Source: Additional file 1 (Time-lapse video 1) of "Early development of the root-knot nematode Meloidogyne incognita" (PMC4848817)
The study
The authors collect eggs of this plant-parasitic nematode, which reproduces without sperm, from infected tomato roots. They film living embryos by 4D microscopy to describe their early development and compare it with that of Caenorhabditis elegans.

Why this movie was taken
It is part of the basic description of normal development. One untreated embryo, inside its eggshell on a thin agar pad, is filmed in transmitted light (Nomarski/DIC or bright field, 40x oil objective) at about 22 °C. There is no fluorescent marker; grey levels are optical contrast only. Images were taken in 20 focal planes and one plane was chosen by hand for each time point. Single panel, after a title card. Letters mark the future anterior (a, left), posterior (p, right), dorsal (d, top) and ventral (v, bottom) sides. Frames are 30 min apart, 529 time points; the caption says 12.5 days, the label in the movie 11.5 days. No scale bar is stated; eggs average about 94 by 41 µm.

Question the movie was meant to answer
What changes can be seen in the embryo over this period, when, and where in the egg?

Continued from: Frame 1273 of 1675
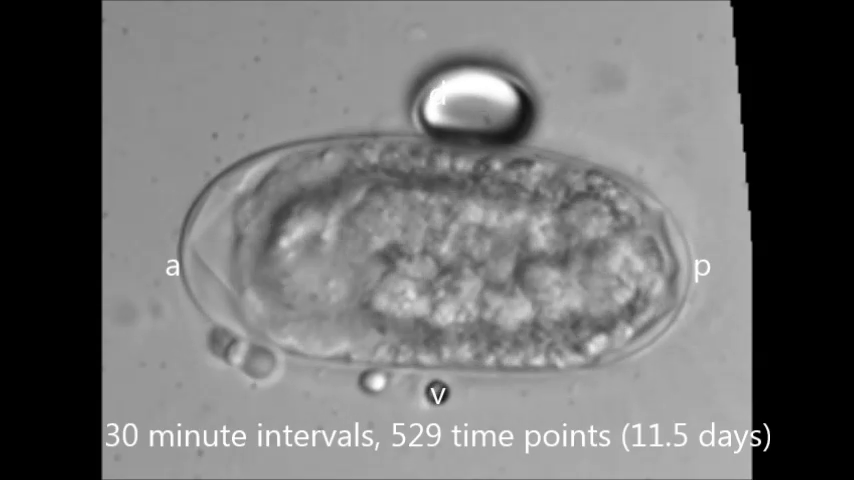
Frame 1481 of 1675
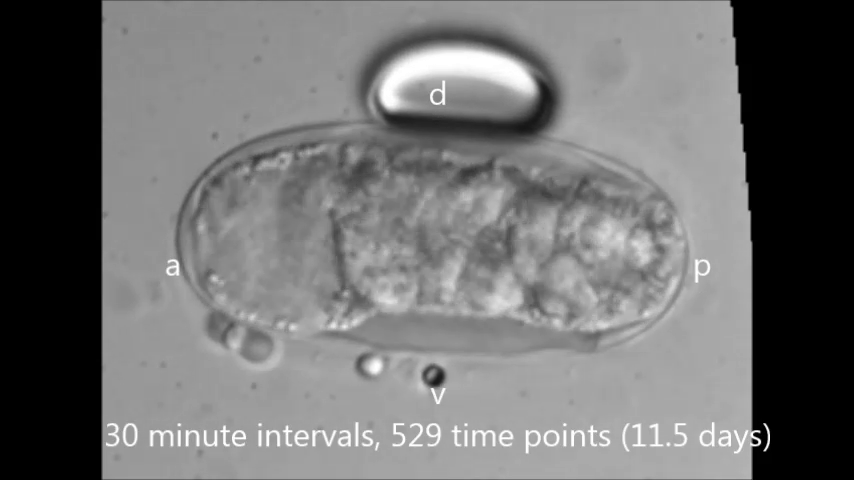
The embryo is beginning to change from an ovoid into a worm: its body narrows and lengthens slightly, hollowing along the ventral side. For most of the first 20 hours or more of this nearly 35-hour interval its outline hardly changes, while a sharp transverse border forms, by about 17 hours, between the smooth front and the granular rear. That border lasts, so the earlier clearing was more than focus. It is probably the pharynx–gut junction, with yolk kept in large gut cells whose outlines now show.

In roughly the last ten hours the ventral surface draws away from the shell, leaving a widening space along the mid-trunk, and over the same hours the head advances into the anterior gap. A thin posterior dorsal space appears as well. Thinning and lengthening together suggest that tissue is being redistributed lengthwise rather than added.

In *C. elegans*, actomyosin in the epidermis squeezes the embryo circumferentially to elongate it (PMC6027879); the same probably happens here. A brief surface view shows granules in short transverse rows, perhaps aligned epidermal cells. No fold or tail is distinct yet.

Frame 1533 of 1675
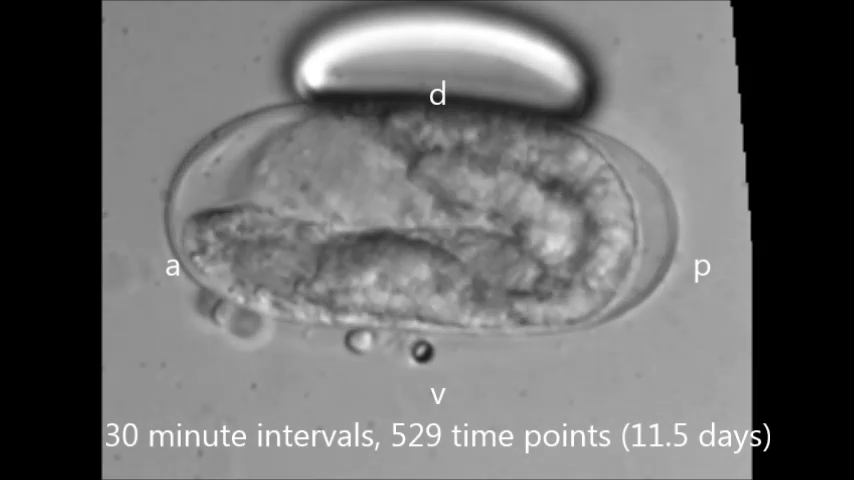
The embryo starts to bend and then folds into a worm, doubling back ventrally inside a shell that gives its lengthening body no more room. The first two hours or so of this roughly 9-hour interval bring little change. Then the body bends differently in successive images: a dorsal dent opens toward the rear, the ventral hollow flattens, and a dorsal dent appears behind the head. About 5 hours in, the tail end is bent sharply dorsally; half an hour later it is bent ventrally instead. Squeezing by the epidermis would hardly reverse a bend so fast, so these are probably the first twitches of body-wall muscle. In *Heterodera glycines* movement likewise starts at the tadpole stage, before the worm shape (PMC5225516).

From there the ventral bend is kept. Over about three hours it becomes a true fold: the tail curls under the trunk, then reaches forward past the head to the anterior end of the egg. Circumferential squeezing, which I proposed earlier, fits the quick thinning and lengthening without growth. In *C. elegans* muscle is needed to elongate beyond about twofold; whether these twitches help here is unclear. The head has also drawn back, so sliding of the whole body probably helped carry the tail forward.

The smooth front still meets the granular gut at an oblique border, supporting the pharynx–gut reading, and the yolky tissue now follows the bend.

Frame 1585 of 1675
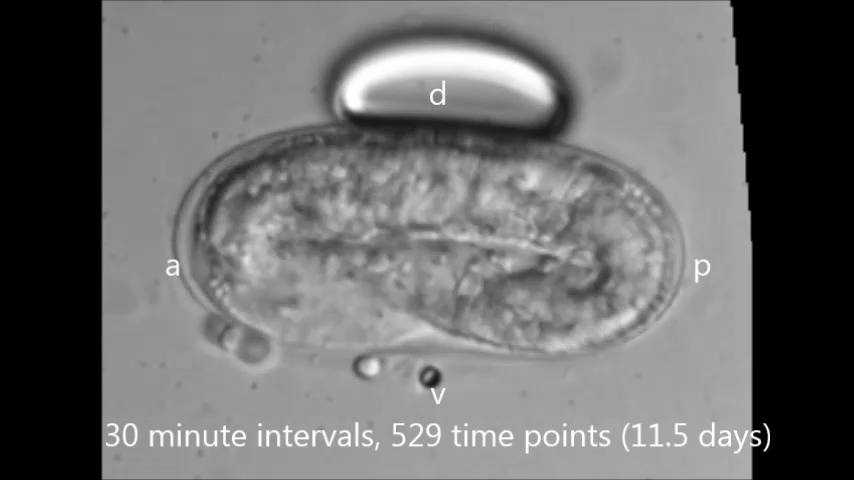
The embryo now moves as a worm inside the shell, changing its position in almost every image while it continues to lengthen. For the first two hours of these roughly 8–9 hours the smooth, yolk-poor front stays mostly near the anterior end. It then lies ventrally and, half an hour later, at the posterior pole. After that it passes among the dorsal and ventral sides and both ends, with the granular gut folding in new ways behind it. Growth or sliding alone would hardly carry the head end for end within an hour, so body-wall muscle is probably now bending the whole body rather than just the tail. In *C. elegans*, muscle-driven bending and turning accompany the later phase of elongation (PMC11189629); single twitches here are lost between 30-minute images.

About halfway, a narrow rounded tip, probably the tail, has curled around the anterior pole and abuts the smooth front, further than the tail reached before. The body now nearly fills both ends of the shell, with closely pressed folds and a coil posteriorly, as expected if epidermal squeezing is still turning width into length. The orientation letters no longer track the worm's own axes. No feeding stylet or shed cuticle can yet be identified.

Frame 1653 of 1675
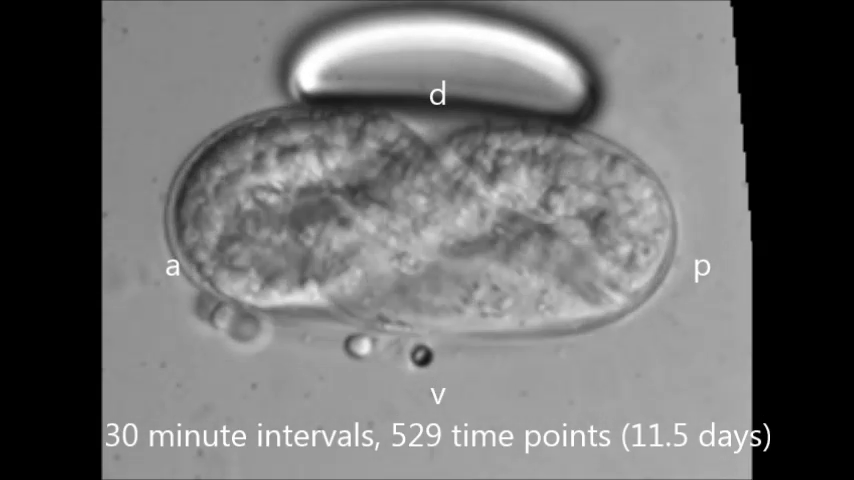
The embryo is now a vigorously moving worm that bends and turns its whole body inside an intact eggshell. Over these roughly 11 hours the smooth front travels between the two poles of the egg again and again, changing ends at least eight times in one stretch of about six and a half hours, often from one image to the next. The trunk meanwhile switches from parallel folds to an oblique S, and finally to loops that cross near mid-egg. Such repeated reversals strengthen the case for body-wall muscle working against the cuticle or epidermis, probably under early nervous control, although the 30-minute sampling hides each contraction and must miss some turns.

The more tightly wound loops suggest a longer, thinner body, but one focal plane through a moving coil cannot measure that. The rear stays densely granular, so the gut still holds much of its yolk. In other work, infective root-knot juveniles live on stored reserves until they feed in a root.

I see no stylet, loosened cuticle or shell opening, so neither the moult nor hatching can be placed here. The egg has shifted as the outside bubble enlarged, which need not reflect worm force.

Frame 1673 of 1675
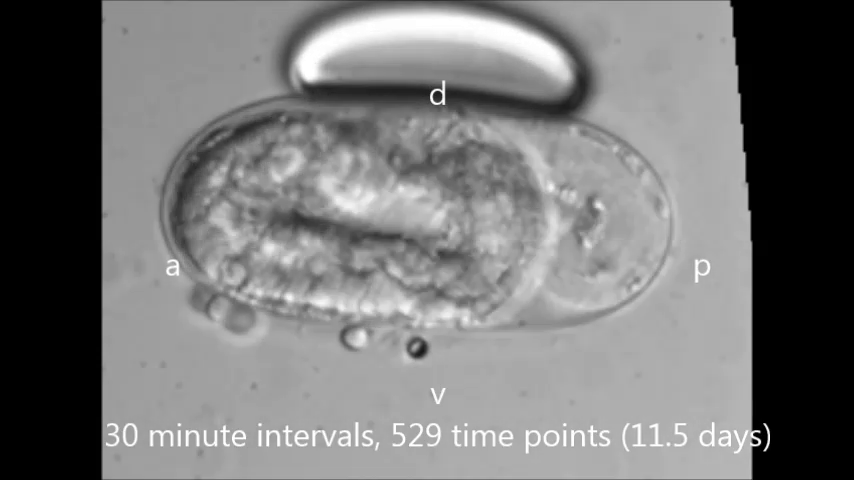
The worm is still actively turning inside a closed eggshell, and in these roughly three hours it goes end for end and back. About an hour in, clear tissue fills the posterior end. Half an hour later the smooth front lies along the ventral side toward the anterior pole, with the gut border posterior; an hour after that, following an oblique S, the arrangement is nearly its mirror image. Such swaps within one or two images require whole-body bending, which strengthens the case for working body-wall muscle.

In the two mirror-image views the smooth tissue ends sharply against coarse gut granules, so the pharynx–gut division has survived all this movement and the gut still holds yolk. Faint cross-striping on a loop could be cuticle rings, but is too weak to be sure.

Now granular loops again fill the anterior two-thirds, bounded by a pale curved edge, much as two hours before. The clear posterior area is probably the smooth front bent around the pole, and the pale edge probably the flank of the loop beside it, although fluid could contribute. No stylet, shed cuticle or shell breach is identifiable. In *Heterodera glycines* the stylet is completed only late, after the moult inside the shell (PMC5225516), so this worm may still be a first-stage juvenile, but its stage stays unproven. Hatching has not occurred this close to the film's end.

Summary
The embryo turns one yolky egg into a moving worm within a closed shell, without visible growth. Counting 30 minutes per image from its first appearance, the movie spans about 11.0 days, fewer than either stated total. The egg was probably already cleaving at the start and had two cells by about 1.5 h. The posterior cell divided at about 11.5 h and the anterior one at 13 h, giving four cells in a row that became staggered by 21 h. The most posterior cell then divided alone (about 26 h), followed by the two anterior-derived cells together (about 32 h), giving about seven cells. Bursts of division, separated by long interphases, produced a compact mass by about day 5.3. An outer layer, probably epidermis, was first visible at about day 5.7 and distinct by day 6.8, and a yolk-poor front, probably head and pharynx, separated from a yolk-rich gut by day 8.2. Lengthening began at about day 9.2, the body was bending back and forth by day 9.9 and folded by day 10, probably through epidermal squeezing with some early muscle action. From about day 10.1 to the end the worm repeatedly turned end for end, which implies working muscle. It had not hatched.

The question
The movie answers the question partly. The early changes are clear: a transverse division at mid-egg (frames 93–145), posterior-first lengthwise divisions and a rearranged four-cell stage (217), a division at the posterior pole alone (269), and a joint division of the two anterior-derived cells while the dorsal cell waits (377). This order matches that reported for *Heterodera glycines* (PMC5225516) and differs from *C. elegans*. Later cleavage is visible, but cells cannot be counted reliably in one plane (501–857); large cells come to lie inside the embryo at about day 4.5 (857). The outer layer appears first at the anterior end (1065), and the smooth front and granular rear separate along the long axis (1273). Body narrowing (1481), bending and ventral folding (1533) and whole-egg movement (1585–1673) are also clear. Meiosis, polarity establishment, the inward cell movements of gastrulation, the moult and stylet formation are not resolved; hatching is not seen.

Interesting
1. Cells became strongly lobed around nearly every early division that can be followed and smoothed afterwards (93–145, 217, 269, 377, 857). Cortical actomyosin may contract unusually strongly around cytokinesis; another egg from the same authors lobes for days without dividing, so lobing does not need a completed division. I am confident of the lobing, less of its cause. Imaging every minute with live membrane or DNA dyes, plus myosin inhibition in permeabilised eggs, would test this.

2. Four cells first lay in a row and then slid into a staggered packing over hours without dividing (217). The row is known from related nematodes (PMC3195109); adhesion and shell confinement may then set the contacts that carry fate signals. I am fairly confident of the rearrangement, but not of its function. Shell removal or compression, with full 3D lineage tracing, would test it.

3. After more than nine days of slower development the tail bent dorsally and then ventrally within half an hour, folded within about three hours, and whole-body turning followed about two hours later (1533–1585). Muscle may therefore begin to twitch before the fold forms, while the epidermis does most of the early squeezing. The timing of the bends is clear; the mechanism is a guess. Actin and muscle-protein staining at staged times, faster imaging, and paralysing drugs in permeabilised eggs, could separate these contributions.

